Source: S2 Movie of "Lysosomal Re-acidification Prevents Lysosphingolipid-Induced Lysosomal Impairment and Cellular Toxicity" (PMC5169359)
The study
The authors ask how lipids that build up in lysosomal storage disorders, such as psychosine in Krabbe disease, affect lysosomes and behaviour of cultured oligodendrocyte/type-2 astrocyte progenitor cells (O-2A/OPCs), and test candidate protective drugs.

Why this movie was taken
It is one of three time-lapse movies of live rat O-2A/OPCs given vehicle, bafilomycin A or psychosine; this one is 100 nM bafilomycin A, an inhibitor of the lysosomal proton pump (V-ATPase). Cells were preloaded with a ratiometric lysosomal pH dye (LysoSensor Yellow/Blue dextran in the methods), imaged by confocal microscopy. The methods read emission at 450 nm (called acidic) and 521 nm (called alkaline); the dye is usually described the other way round. The paper does not say which channel is shown green and which blue, so the colours alone should not be read as pH. Single panel; printed clock 0 to about 4 min 55 s; scale bar 50 µm. The moment of drug addition is not marked.

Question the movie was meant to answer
Does the lysosomal pH dye signal change over about 5 min with bafilomycin A, and if so how and when?

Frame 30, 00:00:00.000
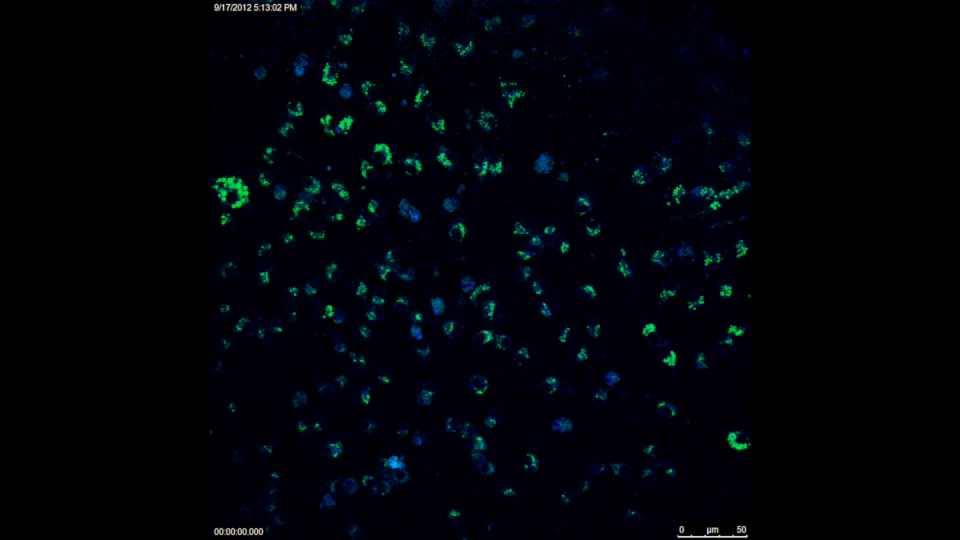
These rat oligodendrocyte/type-2 astrocyte progenitors carry a pH-sensitive dye on dextran, a sugar polymer too large to cross membranes, which cells generally take up by endocytosis and deliver to lysosomes. There the V-ATPase spends ATP to pump protons inward, offsetting a steady proton leak and holding the lumen near pH 4.5-5, where acid hydrolases digest lipids and proteins. Bafilomycin A blocks that pump, so the leak should gradually win and the lumen should alkalinise. The experiment asks whether the dye reports this within five minutes.

At clock zero, most cells hold the dye in discrete puncta packed into crescents or partial rings around a dark space, probably the nucleus. This is the usual perinuclear position of lysosomes and suggests that the compartments are intact and retaining their dextran. One emission channel dominates in these puncta, but since its identity is not given and drug timing is unmarked, I take this only as the starting ratio, not as proof of acidity.

Cells already differ. A scattered minority are filled more diffusely, with the other channel stronger; these are probably damaged or dying cells with dye outside lysosomes, although autofluorescence is possible. A few cells, including one with large, bright vesicles, have taken up much more dye.

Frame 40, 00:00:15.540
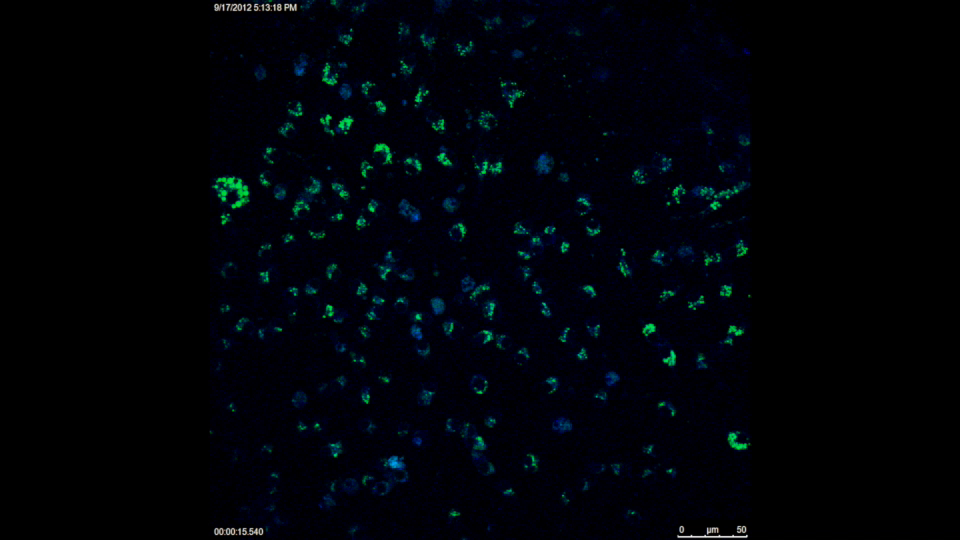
The lysosomes already lose signal over these first 15 seconds, although they stay in place. The same puncta form the same perinuclear crescents and the same channel dominates, yet that channel falls by about 9-10% in almost every punctate cluster, bright ones included, and the weaker channel by about 11%. Because both channels drop together, the ratio barely moves. Alkalinisation after V-ATPase block would be expected to shift that ratio, so this is not yet a clear pH response; even with the pump stopped, lumenal buffering and a slow proton leak would be expected to delay one.

The diffusely filled cells fade too, by about 12-15% in both channels. Since they probably hold dye outside intact lysosomes, or autofluoresce, a shared loss points first to bleaching by the scan or a focus change. The vehicle-treated cells lose about 5% over the same interval, so the fading here is roughly twice as fast; bafilomycin is one possible reason, and differences between cultures or in illumination are others. This interval is therefore not a flat baseline.

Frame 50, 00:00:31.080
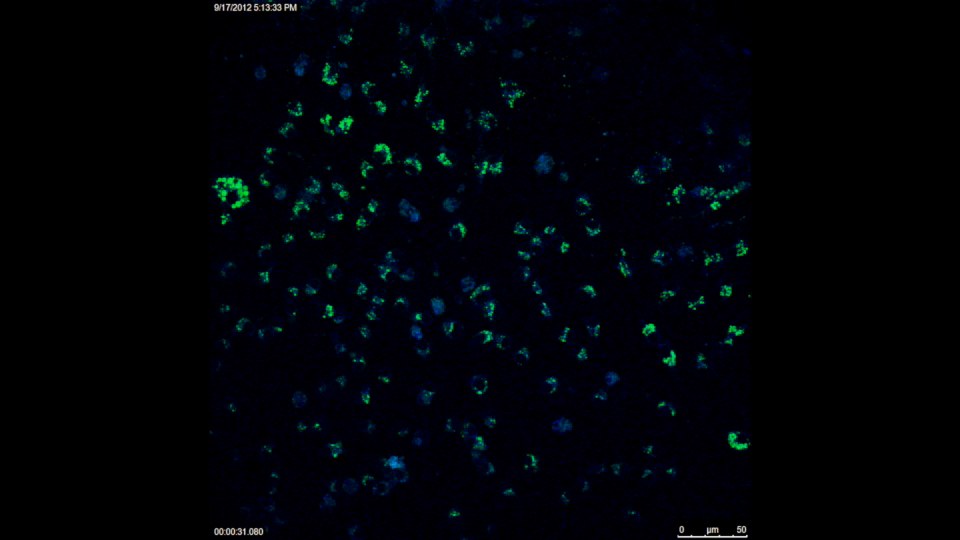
The lysosomes keep losing signal at half a minute: across nearly all perinuclear clusters the dominant channel falls another 8% and the weaker one about 6%, leaving both near 82% of their starting level. The heavily loaded cell with large vesicles fades least, partly because its brightest vesicles begin near the display ceiling. The crescents keep their places and no new haze surrounds them, so the dextran appears enclosed and there is no burst of leakage.

The diffusely filled cells fade again as well, which fits progressive bleaching or focus drift better than an event confined to lysosomes. Vehicle-treated cells have lost about 9% of the dominant channel by this time, half as much, so routine imaging loss may not account for all of it.

In this step the dominant channel falls slightly faster than the other, so the balance moves a few per cent back toward where it began or just below. A pH shift that small cannot be separated from unequal fading. If the V-ATPase is already blocked, buffering and a slow proton leak are probably still limiting the change.

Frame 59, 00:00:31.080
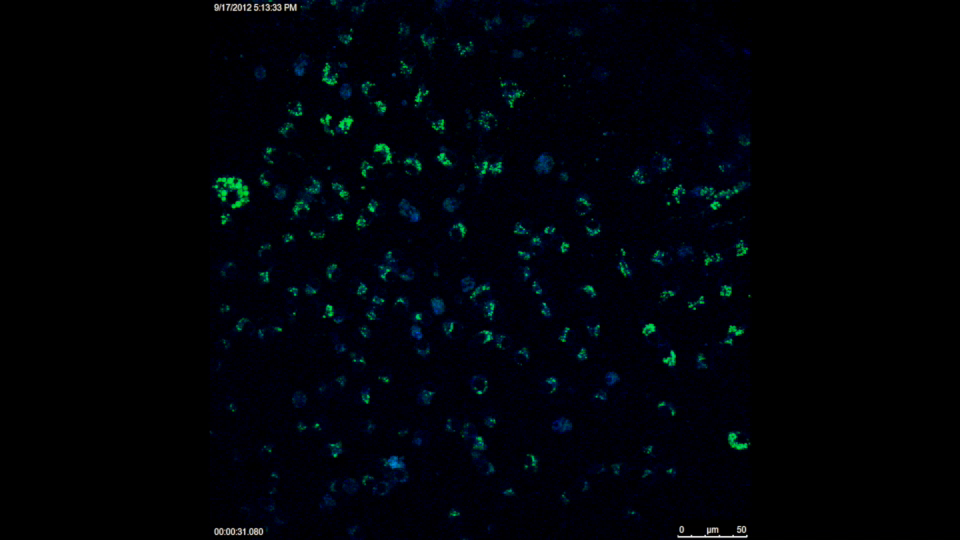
No biological time passes here: the clock stays at 31.080 s and every cell keeps the same puncta and the same balance between channels, so this is the same scan held on screen. The unchanged lysosomes therefore say nothing new about bafilomycin A, and should not be counted as further evidence that they resist alkalinisation or that the V-ATPase is still working.

The repeat does show how coarsely the lysosomes are being sampled. The clock values so far are 15.54 s apart, so the cells were probably scanned only about that often. A slow proton leak over minutes could still be followed at that rate, but brief lysosome movements or a quick pH step between scans would be missed or appear as a single jump. Any drug response has to be judged between scans with different clock times.

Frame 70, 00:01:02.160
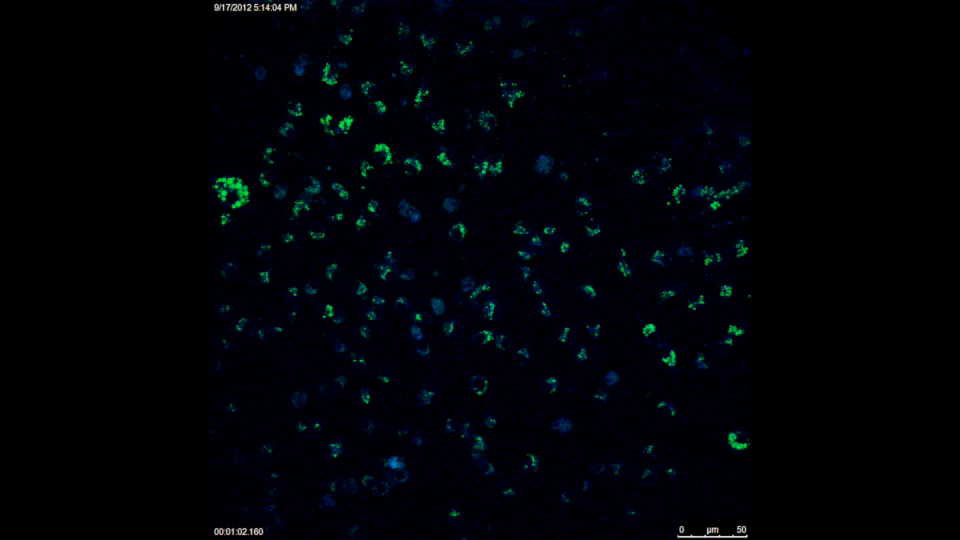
A minute into the record, the lysosomes have lost about a quarter of their dominant-channel signal. Over the last two scans that channel falls another 10% or so across most perinuclear clusters, and the weaker one about 6%, to roughly 74% and 78% of their starting levels. Bright and moderately bright puncta share the loss. The same channel still dominates and the ratio is only a few per cent lower than at the start, so there is no step or cell-by-cell switch of the kind a large proton loss might give.

The crescents remain recognisable cell by cell, so the lysosomes have not dispersed or visibly swollen. The most heavily loaded cell is fading too, by about 9%, with its brightest vesicles near the display ceiling, which hides part of the change.

The diffusely filled cells dim alongside, so bleaching or focus drift probably contributes. In the vehicle movie, however, the dominant channel has fallen only about 12% by now. The extra loss could come from bafilomycin, perhaps through a dye that dims as protons leave, or from differences in culture or illumination.

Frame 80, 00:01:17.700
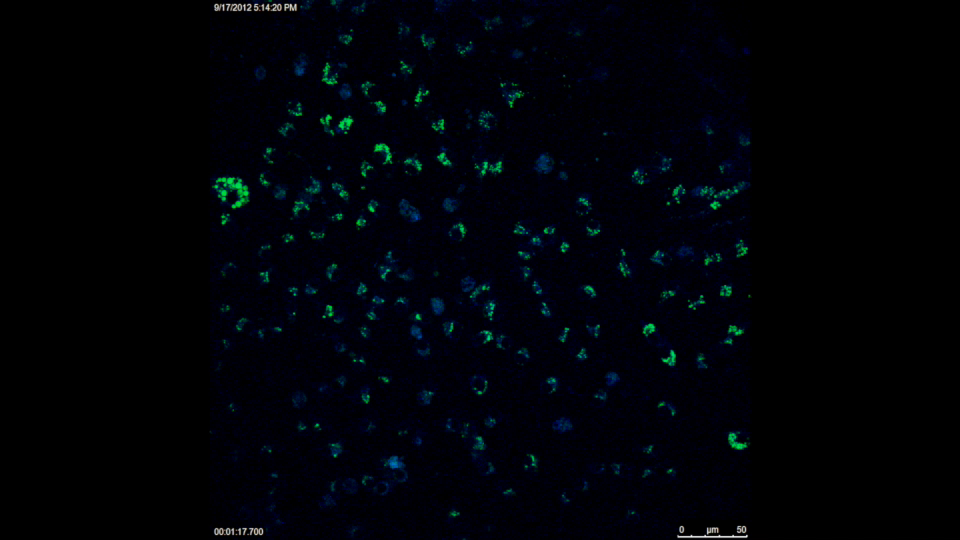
The fading of the lysosomes slows but continues at 1 min 18 s. In this one new scan the dominant channel falls about 3% and the weaker one about 2% across the perinuclear clusters, which keep their places and show no escaping haze. Since clock zero they have lost about 29% and 24% respectively, against about 15% and 8% in vehicle-treated cells.

The rapid early loss followed by a slower one is shared by bright and dim puncta and by diffusely filled cells, so bleaching or focus drift still explains at least part of it. Vehicle cells show the same curve at about half the size.

The ratio has slipped by about 5% toward balance between channels, because the dominant channel is now falling faster. Proton leak in intact lysosomes could produce such a shift, but so could unequal bleaching, and vehicle cells have slipped by a similar amount. Whether V-ATPase is already blocked remains unresolved.

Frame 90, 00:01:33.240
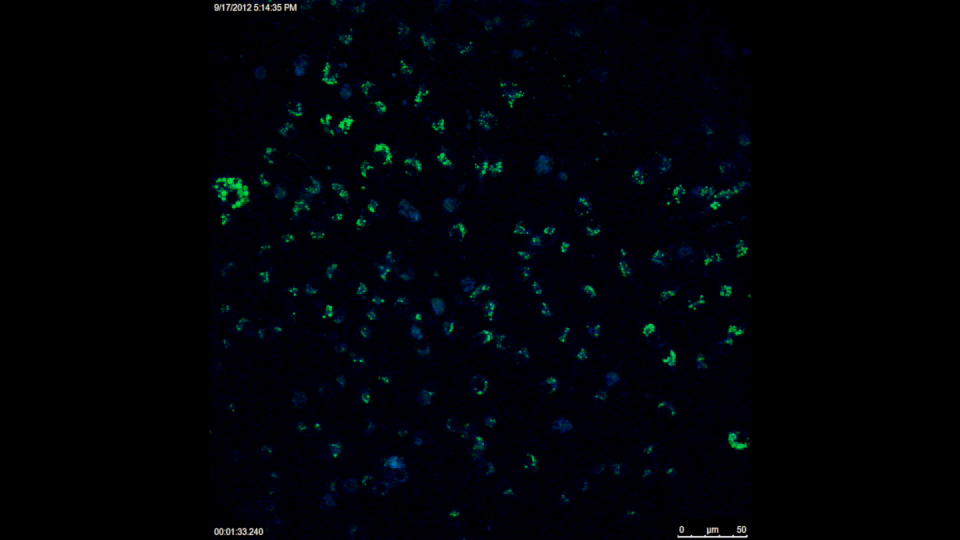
The lysosomes pass a minute and a half still losing signal in both channels, by about 3% in this single new scan. Their puncta keep the same perinuclear arrangement, cell by cell, and the same dominant channel. The dextran appears enclosed, with no sign of general rupture. Blocking the V-ATPase would not itself be expected to break the membranes; it stops proton entry, and the lumen then alkalinises only as fast as protons leak out against its buffering.

The loss includes bright as well as dim puncta, and the diffusely filled cells have dimmed over the same period, so this is not a lysosome-specific pH change on its own evidence. With both channels falling nearly equally, the ratio moves little. The brightness of intact lysosomes is therefore drifting more than their reported pH, although a slow leak common to all of them could lie beneath the fading. No group of cells has moved ahead of the rest.

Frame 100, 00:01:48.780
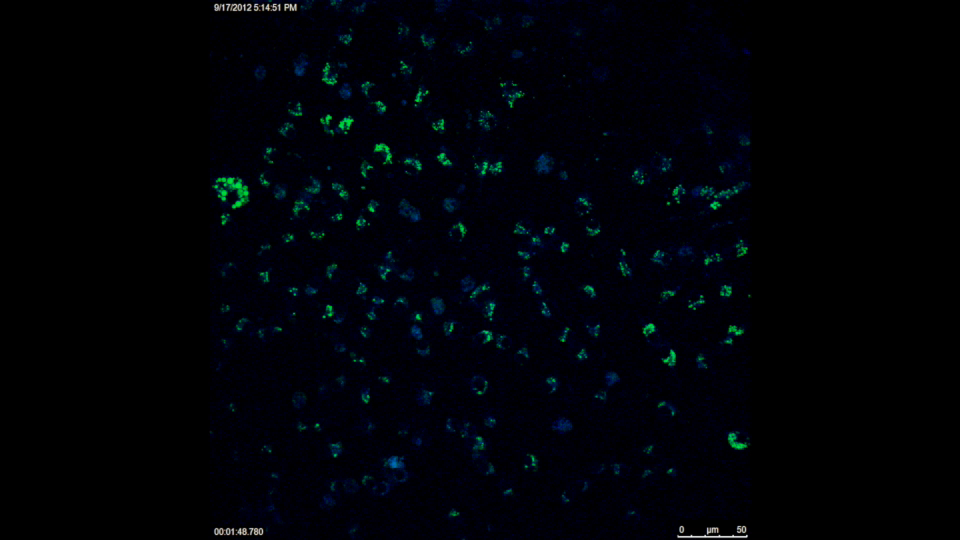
The lysosomes lose slightly more signal at 1 min 49 s, again in both channels and by only about 2-3% in this one new scan. Their puncta keep the same perinuclear crescents and dominant channel, including around the ring-shaped cell and in the large-vesicle cell, so the dextran appears enclosed and the clusters have neither dispersed nor obviously swollen.

The loss is not confined to faint cells: bright clusters fall by about the same fraction. Losing both channels together suggests less detected dye, through bleaching or focus drift, rather than the opposing shift expected of a simple ratiometric pH change. However, the two channels need not respond equally to pH, and this dye can also become dimmer overall as it loses protons, so falling brightness is not proof that pH is constant.

Any proton leak after V-ATPase block therefore remains hard to separate from this background. The scan cannot tell a working pump from a blocked one whose lumen is still buffered.

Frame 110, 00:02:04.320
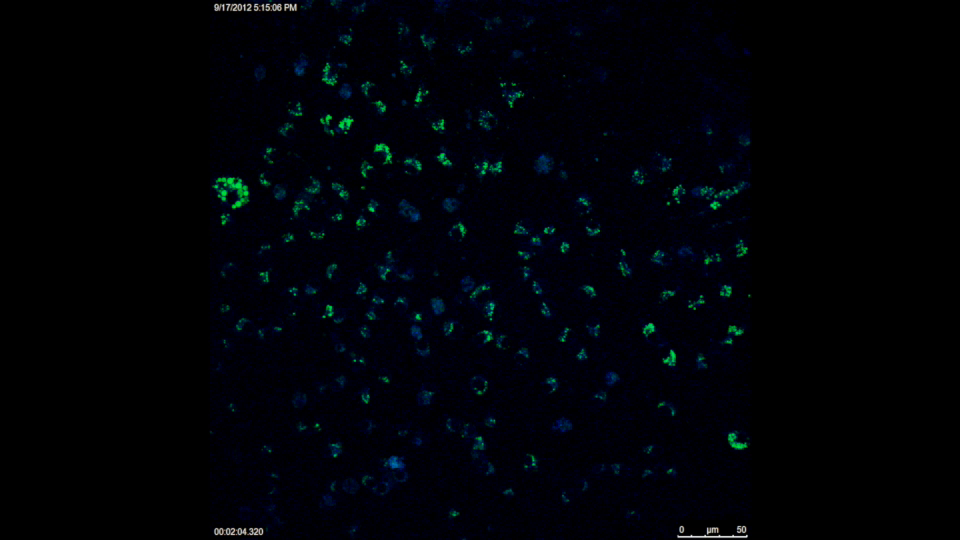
At just over two minutes, the lysosomes are still fading slowly, by about 2% in the dominant channel in this one new scan, and have now lost about 35% of it since clock zero. Vehicle-treated cells have lost about 17%. The same channel dominates everywhere, so bafilomycin A has produced no distinct pH step, but the dye signal has not simply held.

Within some clusters, including the ring-shaped cell and several neighbouring crescents, individual puncta look slightly regrouped while the cluster as a whole stays beside the nucleus. This is probably short-range jostling, as lysosomes in other cells make on microtubule motors, although a small focus shift would also bring different vesicles into the section. It shows no net movement outward.

The diffusely filled cells have faded over the same period, so cells without clear lysosomal puncta share the loss. Part of it is therefore a poor measure of proton leak, and any lumenal pH change remains too small to separate from that background.

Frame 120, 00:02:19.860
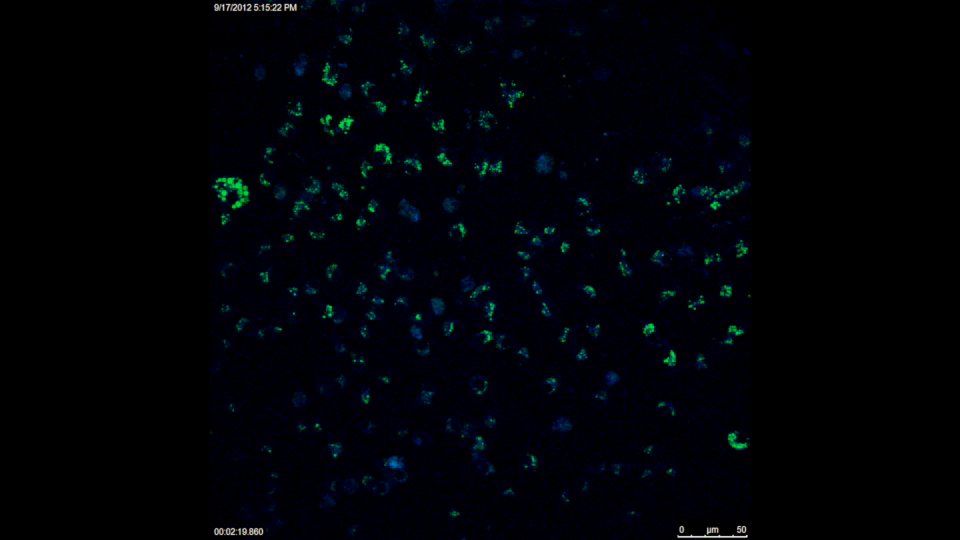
The lysosomes keep their places in this one new scan and fade by another 2% or so in the dominant channel, while the weaker channel is level; the balance drifts slightly, without a distinct bafilomycin step.

The clearest local change is in the ring-shaped cell. Its ring was already one-sided and fading; now the faint puncta opposite the arc drop to about half their previous signal, and the arc itself dims by roughly a quarter in the same scan. Neighbouring clusters do not follow to this degree, so this is probably lysosomes shifting within or out of the optical section rather than a pH response; dye loss from a few of them is possible but shows no accompanying haze.

The diffusely filled cells change little in this step. The slow drift in balance among punctate cells could mean unequal bleaching or a small proton leak after V-ATPase block. Vehicle-treated cells show a similar drift by now, which favours unequal fading.

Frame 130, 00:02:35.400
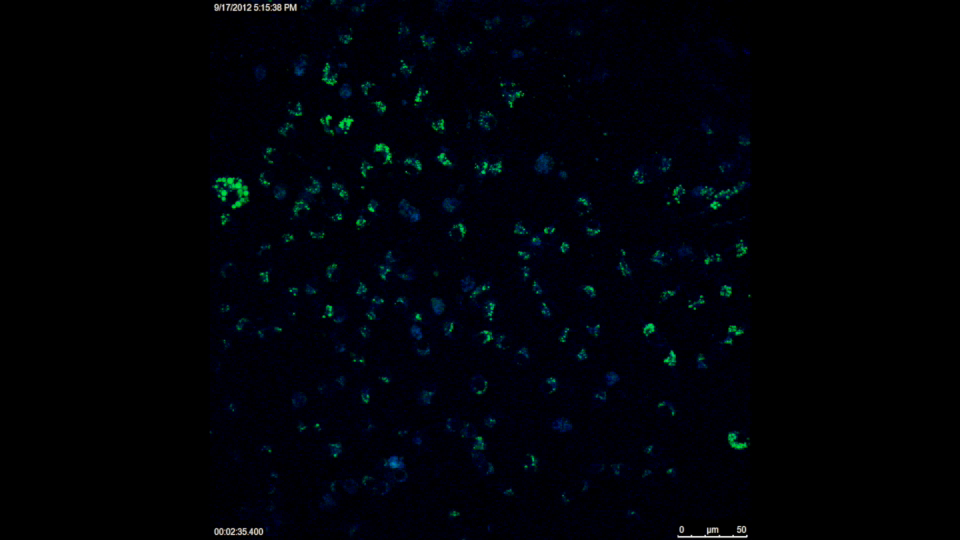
At just past the halfway point, the lysosomes drift a little further toward balance between channels. In this single new scan the dominant channel falls about 3% across the perinuclear clusters while the weaker one stays level. About four-fifths of clusters now report a lower ratio than at clock zero, by about 12% in the typical cluster. That is the direction one would look for in a population-wide pH response, but vehicle-treated cells have moved as far in the same direction, so unequal fading explains it without invoking a blocked V-ATPase. The clusters keep their places, and the large-vesicle cell still holds its dye.

The ring-shaped cell keeps its one-sided arc, which regains some of the signal it lost one scan earlier, while the opposite side stays faint. A partial recovery within 15 seconds favours vesicles moving relative to the optical section over dye loss.

The diffusely filled cells change little and some look slightly brighter in their stronger channel. Bleaching would not produce a gain, so focus or scan noise contributes.

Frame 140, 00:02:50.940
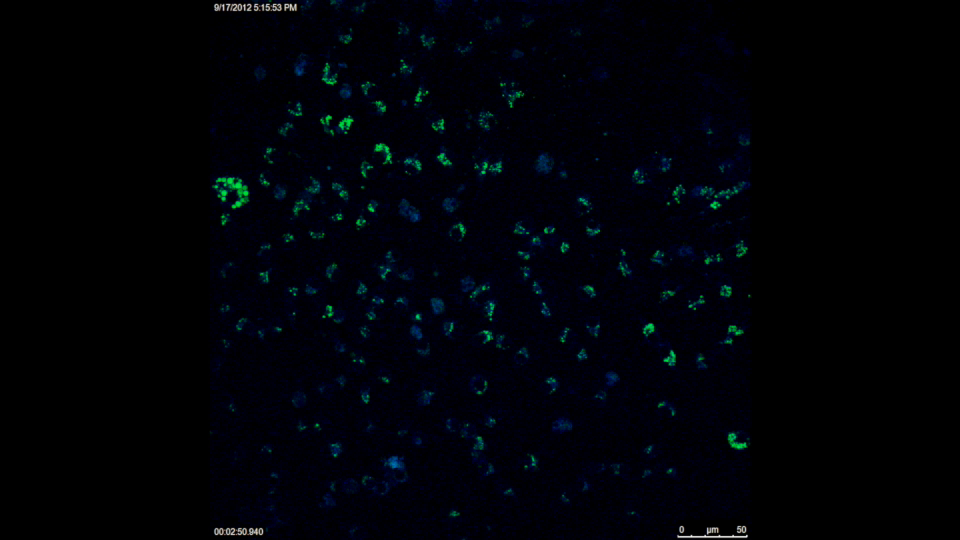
The lysosomes fade by another 2% or so in the dominant channel at 2 min 51 s, while the weaker channel shows no change larger than the scatter between clusters. Bright puncta share the loss: nearly nine in ten of the brightest clusters are slightly dimmer than one scan ago. Their perinuclear positions and their dominant channel are unchanged.

The diffusely filled cells are nearly steady in their stronger channel and lose a little of the other. So the channel that dominates the puncta is now fading slowly in cells with and without clear lysosomes, which again favours bleaching or slight focus drift over a response confined to the lysosomal lumen. The ring-shaped cell keeps its one-sided arc, with only small changes among its puncta.

If the V-ATPase is blocked, these lysosomes are either leaking protons too slowly against their buffering, or changing too little, for the ratio to show it above the fading.

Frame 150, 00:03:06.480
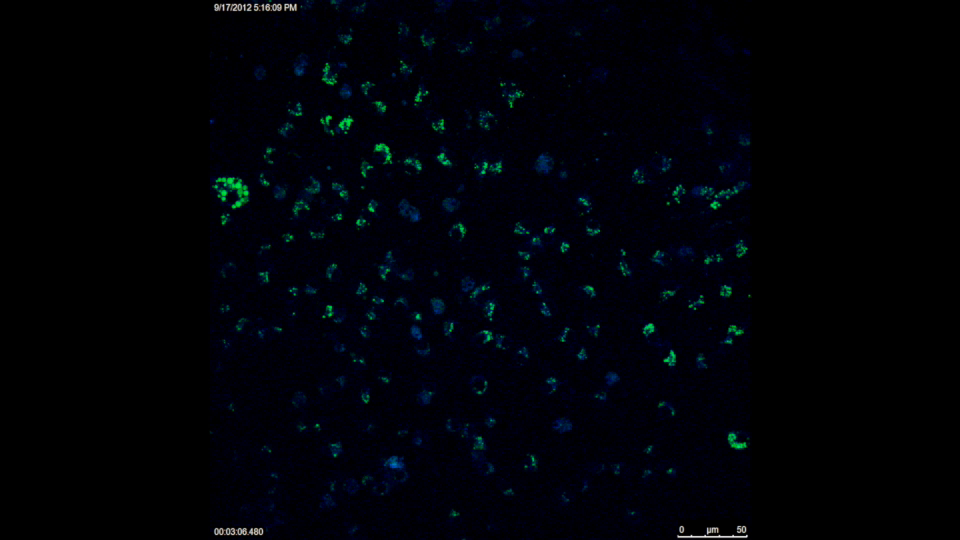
The lysosomes pass three minutes with about 58% of their starting signal in the dominant channel and 68% in the weaker one, after another small loss in this single new scan. The puncta keep the same perinuclear clusters, and both the large-vesicle cell and the moderately bright cells take part in the loss. Vehicle-treated cells have kept about 80% and 90%, so these cells are fading roughly twice as much.

The ratio gives less help. It has fallen by about 13%, much as in vehicle-treated cells, so it does not report a large alkalinisation within the recorded period. Nor does it exclude one: in macrophages the dextran form of this dye was reported to lose sensitivity above about pH 5 (PMC12570321), drug addition is unmarked, and the lumen may have alkalinised before clock zero. A small or slow proton leak after V-ATPase block also remains possible.

The ring-shaped cell keeps its arc, with only slight rearrangement of puncta. A few diffusely filled cells hold steady or look slightly brighter, so focus or scan noise adds to any bleaching.

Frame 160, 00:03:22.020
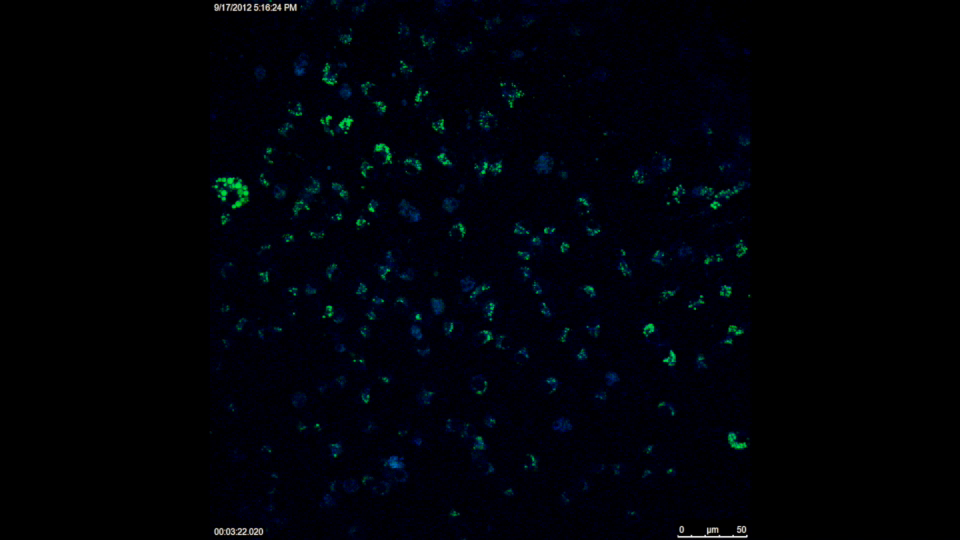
The fading of the lysosomes pauses at 3 min 22 s. In this single new scan neither channel changes measurably across the punctate clusters, which keep their positions and dominant channel; the large-vesicle cell looks the same. Individual puncta in some moderately bright clusters look dimmer in the dominant channel, while others look brighter, so this is scatter rather than a coordinated bafilomycin response. Lysosomal rupture is unlikely, because no new cytoplasmic haze appears around the dimmer puncta.

The pause matters for interpretation. Continued proton leak after V-ATPase block would be expected to keep moving all intact lysosomes one way; a step of about zero suggests that whatever drove the earlier loss has largely run down, or is masked here by a small focus change. A dye population nearing a slower phase of bleaching would do the same. The scan cannot choose between a lumen that has reached a new pH and one that never changed.

